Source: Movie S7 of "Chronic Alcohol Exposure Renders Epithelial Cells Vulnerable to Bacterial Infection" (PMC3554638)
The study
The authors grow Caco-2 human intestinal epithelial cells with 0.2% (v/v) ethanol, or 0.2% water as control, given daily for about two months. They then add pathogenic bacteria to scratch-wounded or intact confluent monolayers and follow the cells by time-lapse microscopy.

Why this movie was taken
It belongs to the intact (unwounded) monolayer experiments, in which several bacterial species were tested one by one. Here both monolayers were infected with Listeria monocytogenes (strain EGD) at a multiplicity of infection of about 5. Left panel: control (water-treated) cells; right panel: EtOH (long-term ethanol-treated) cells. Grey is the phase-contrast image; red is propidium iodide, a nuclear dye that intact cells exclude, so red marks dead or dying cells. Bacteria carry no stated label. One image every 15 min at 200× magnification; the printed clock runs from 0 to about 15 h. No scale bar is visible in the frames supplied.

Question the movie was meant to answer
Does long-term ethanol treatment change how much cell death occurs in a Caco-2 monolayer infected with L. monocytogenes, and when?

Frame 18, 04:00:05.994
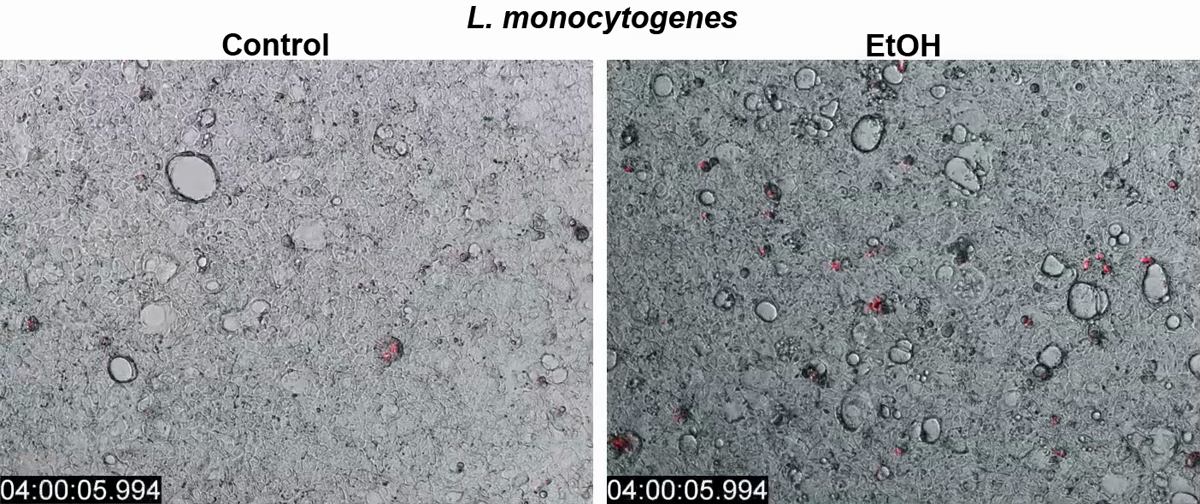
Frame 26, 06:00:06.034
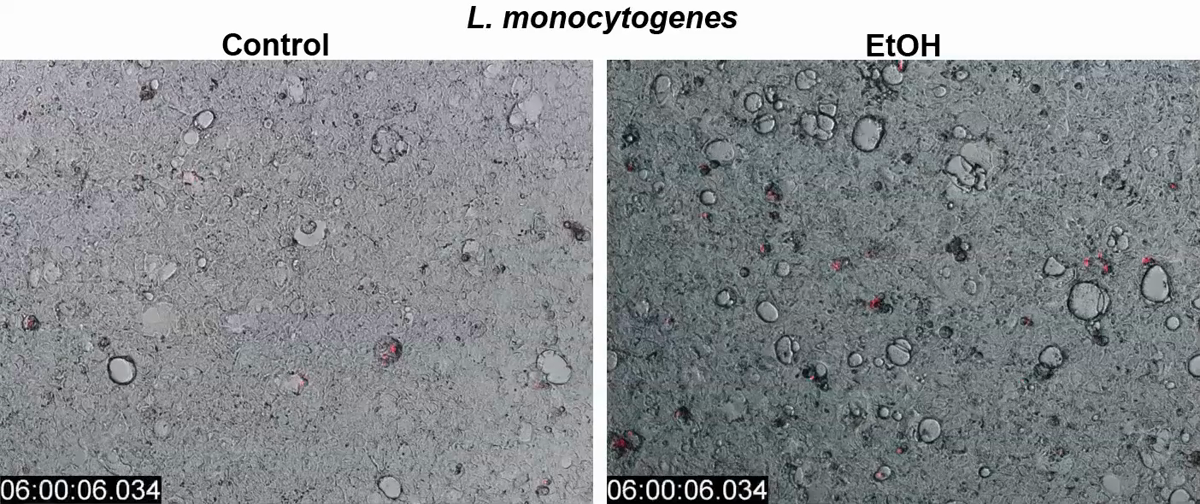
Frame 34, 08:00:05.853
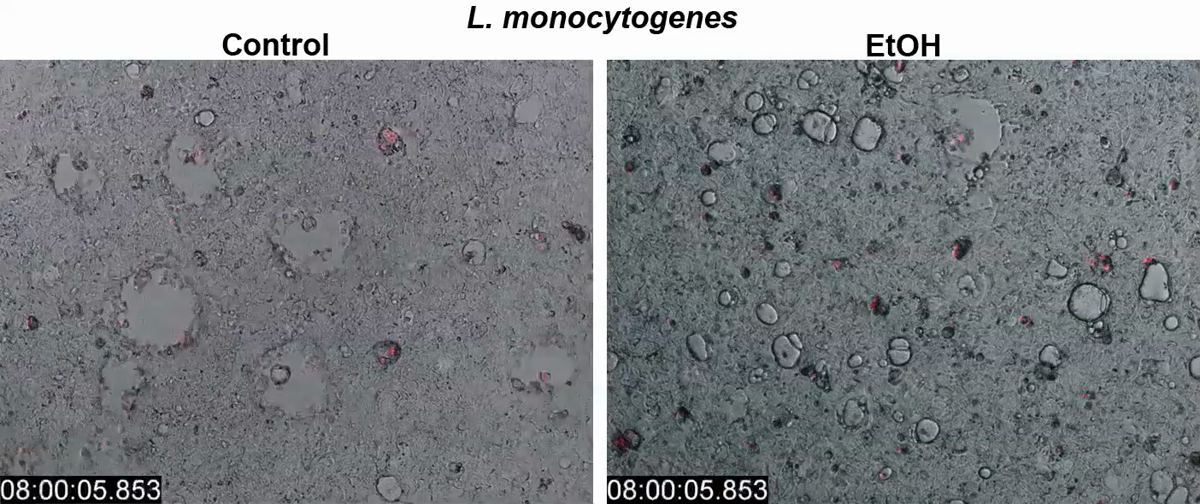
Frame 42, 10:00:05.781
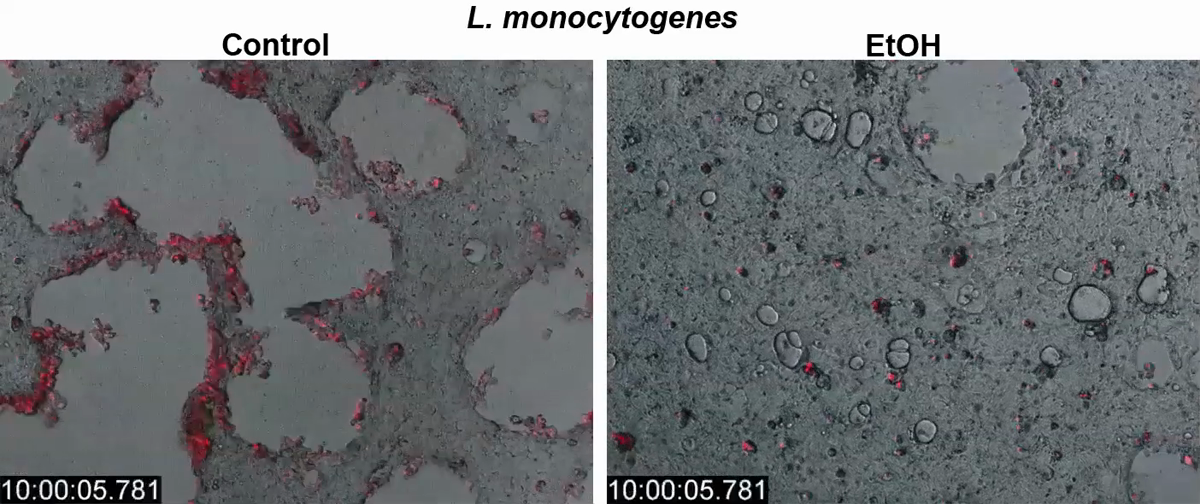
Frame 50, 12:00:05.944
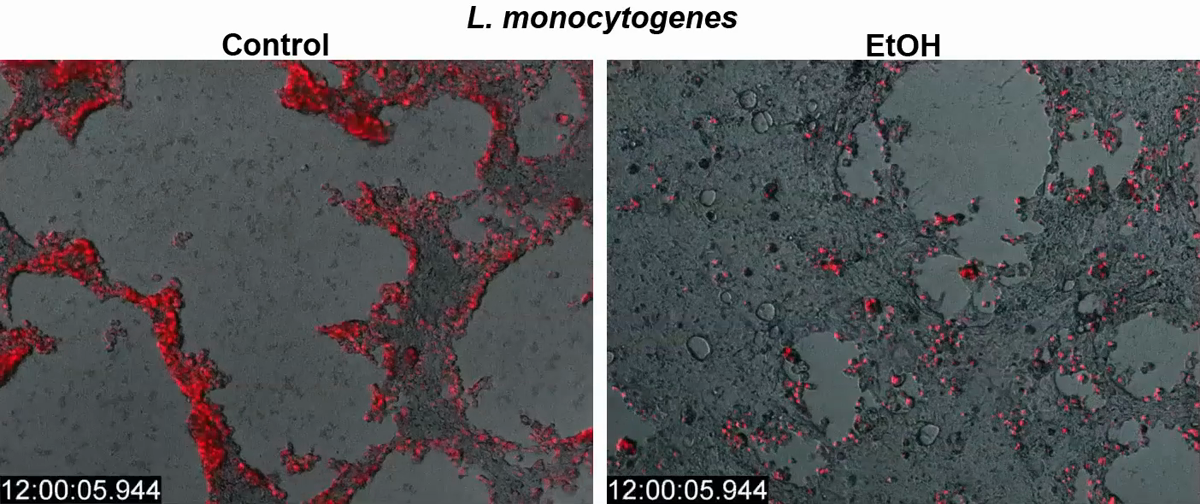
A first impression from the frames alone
Widely separated weak spots give way almost together. Seen: after about seven hours with almost no bare area, roughly seven separated gaps become recognisable between about 07:15 and 08:15, although their parent cavities emptied at very different times (from about 04:00 to after 06:45). Inference: independent local infection foci should open at scattered times. Near-synchrony suggests a sheet-wide change such as a threshold of secreted toxin, bacterial acidification or nutrient depletion of the medium, or a general rise in contractility or loss of anchorage, acting on pre-existing weak points.

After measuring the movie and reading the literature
Holes in infected gut-cell sheet widen together
In one filmed sheet of control gut cells infected with Listeria, eight separate bare holes began to widen within 1.75 hours of each other, and in one other infected well the edges of a scratch switched from closing to pulling back at about the same hours; what drives this was not tested.

The cause of this event cannot be tested on these movies: no medium exchange, gentamicin, bacterial count or pH is available. The timing can.

Caco-2 sheets trap fluid beneath themselves and form blisters. In the control sheet of Movie S7 several blisters rise and collapse between about 04:00 and 07:00 after Listeria is added. Then bare gaps open across the field. Eight verified sites begin to widen at 06:45-08:30, median 7.75 h, SD 0.56 h. Including two detections I excluded, SD is 0.76 h. At the five sites whose collapse could be read by eye, emptying spans 2.5 h and widening 0.5 h, but the test is not significant (p=0.06). Two gaps began from dye-positive clusters, and others open later.

Synchrony alone does not show a sheet-wide cause, because all cells were infected at once. The better evidence is Movie S4, another well, with a scratch. Control wound edges advance until about 6 h and then retract: 12 of 12 edge segments at 7.0-9.0 h, 9 of 12 at 7.0-8.0 h, including stretches with no gap nearby. Neither uninfected wound reverses in 15 h. So this infected sheet begins to recoil in the hours when the S7 gaps open.

Several results go against a simple shared trigger. Ethanol cells in S7 open gaps one at a time over nearly four hours. Ethanol wound edges in S4 are looser: 5 of 12 segments at 7.0-8.0 h. In S4 control, gaps follow edge recoil by about an hour. Motion in S7 starts around gaps; 14 of 15 blocks move by 08:15-08:45 and one lags to 09:15. Light through the bare wound falls and microcolony-like clumps appear, which suggests bacterial overgrowth, but wells with other bacteria also darken without this wave.

I put a shared change at about 55% and synchronised local infection at about 33%.

The paper prints the gaps in Fig 4G without comment, and its total-dye curve in Fig 4H rises from about 9 h. Fig 3H shows the wound shrinking then growing at 5 h spacing. Pore-forming toxins are known to alter or detach Caco-2 sheets. What remains new is the timing of separate gaps in one field and of edge reversal in one well: a modest new case of a known kind.

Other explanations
Synchronised local infection, about 33%: all cells met bacteria at t=0, so separate foci may mature together with no shared signal. For: single inoculation; dye-positive debris at several sites before opening; motion starts around gaps; scatter in S7 EtOH. Against: 9 of 12 S4 control edge segments turn within an hour, including stretches with no visible gap. A random-failure null with hazard proportional to bacterial number (assumed doubling 0.67-1 h) gives onset SD 1.2-1.9 h against 0.56 h seen (0.76 h with all 10 detections); steeper hazards narrow this, so the rival is not excluded.
Mechanical chain, in which one gap loads the next, about 6%. For: site A leads by 45 min and gap-bearing blocks move first. Against: distant gaps B, F and H open within 1.75 h while tissue between has moved little.
Focus or display artefact, about 3%. Against: gaps persist, grow and have rounded, dye-positive rim cells.
Light damage or culture exhaustion without bacteria, about 3%. Against: uninfected S2 intact for 25 h, uninfected S1 wounds keep closing.

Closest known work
Nearest opened: PMC3554638, the source. Same events visible in Fig 4G and plotted coarsely in Fig 3H. Left as new: per-gap onset times, their separation from emptying times, and the hour of edge reversal in S4.
PMC8402498 (passages opened): E. coli haemolysin gives focal leaks and cell detachment in Caco-2 sheets; same broad kind, different bacterium; in the passages read, no timing across separate lesions.
PMC4472510 (passages opened): purified listeriolysin O drops Caco-2 electrical resistance within minutes and alters claudin-1 and actin; makes a medium-borne toxin plausible; no live infection or gaps in the passages read.
PMC6363384 (passages opened): Listeria foci in MDCK with gentamicin to 22 h, intracellular doubling about 180 min; passages read describe no holes; cell line and dose differ.
PMC9257086 and PMC13469578 (abstracts only): extrusion of infected cells, and modelled spontaneous holes; neither covers this case.

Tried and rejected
A fixed texture threshold failed after frame 36; local normalisation replaced it. The gap detector missed many visible gaps in S4 control (1 found) and several in S7 EtOH (4 found, SD 1.48 h), so no numerical comparison of spread between panels is claimed. S4 EtOH late right-edge onsets (10.75, 11.5 h) may be tracking errors caused by gaps and clumps, but are counted against. Absorbance was not fitted for a growth rate because exposure settings are unknown. Emptying and widening times did not correlate significantly (rho 0.45, p=0.45, n=5). Seven literature searches returned no paper timing separate gaps in a Listeria-infected sheet; the search covers titles and abstracts of open papers only. Not run: a blinded reading of emptying times.

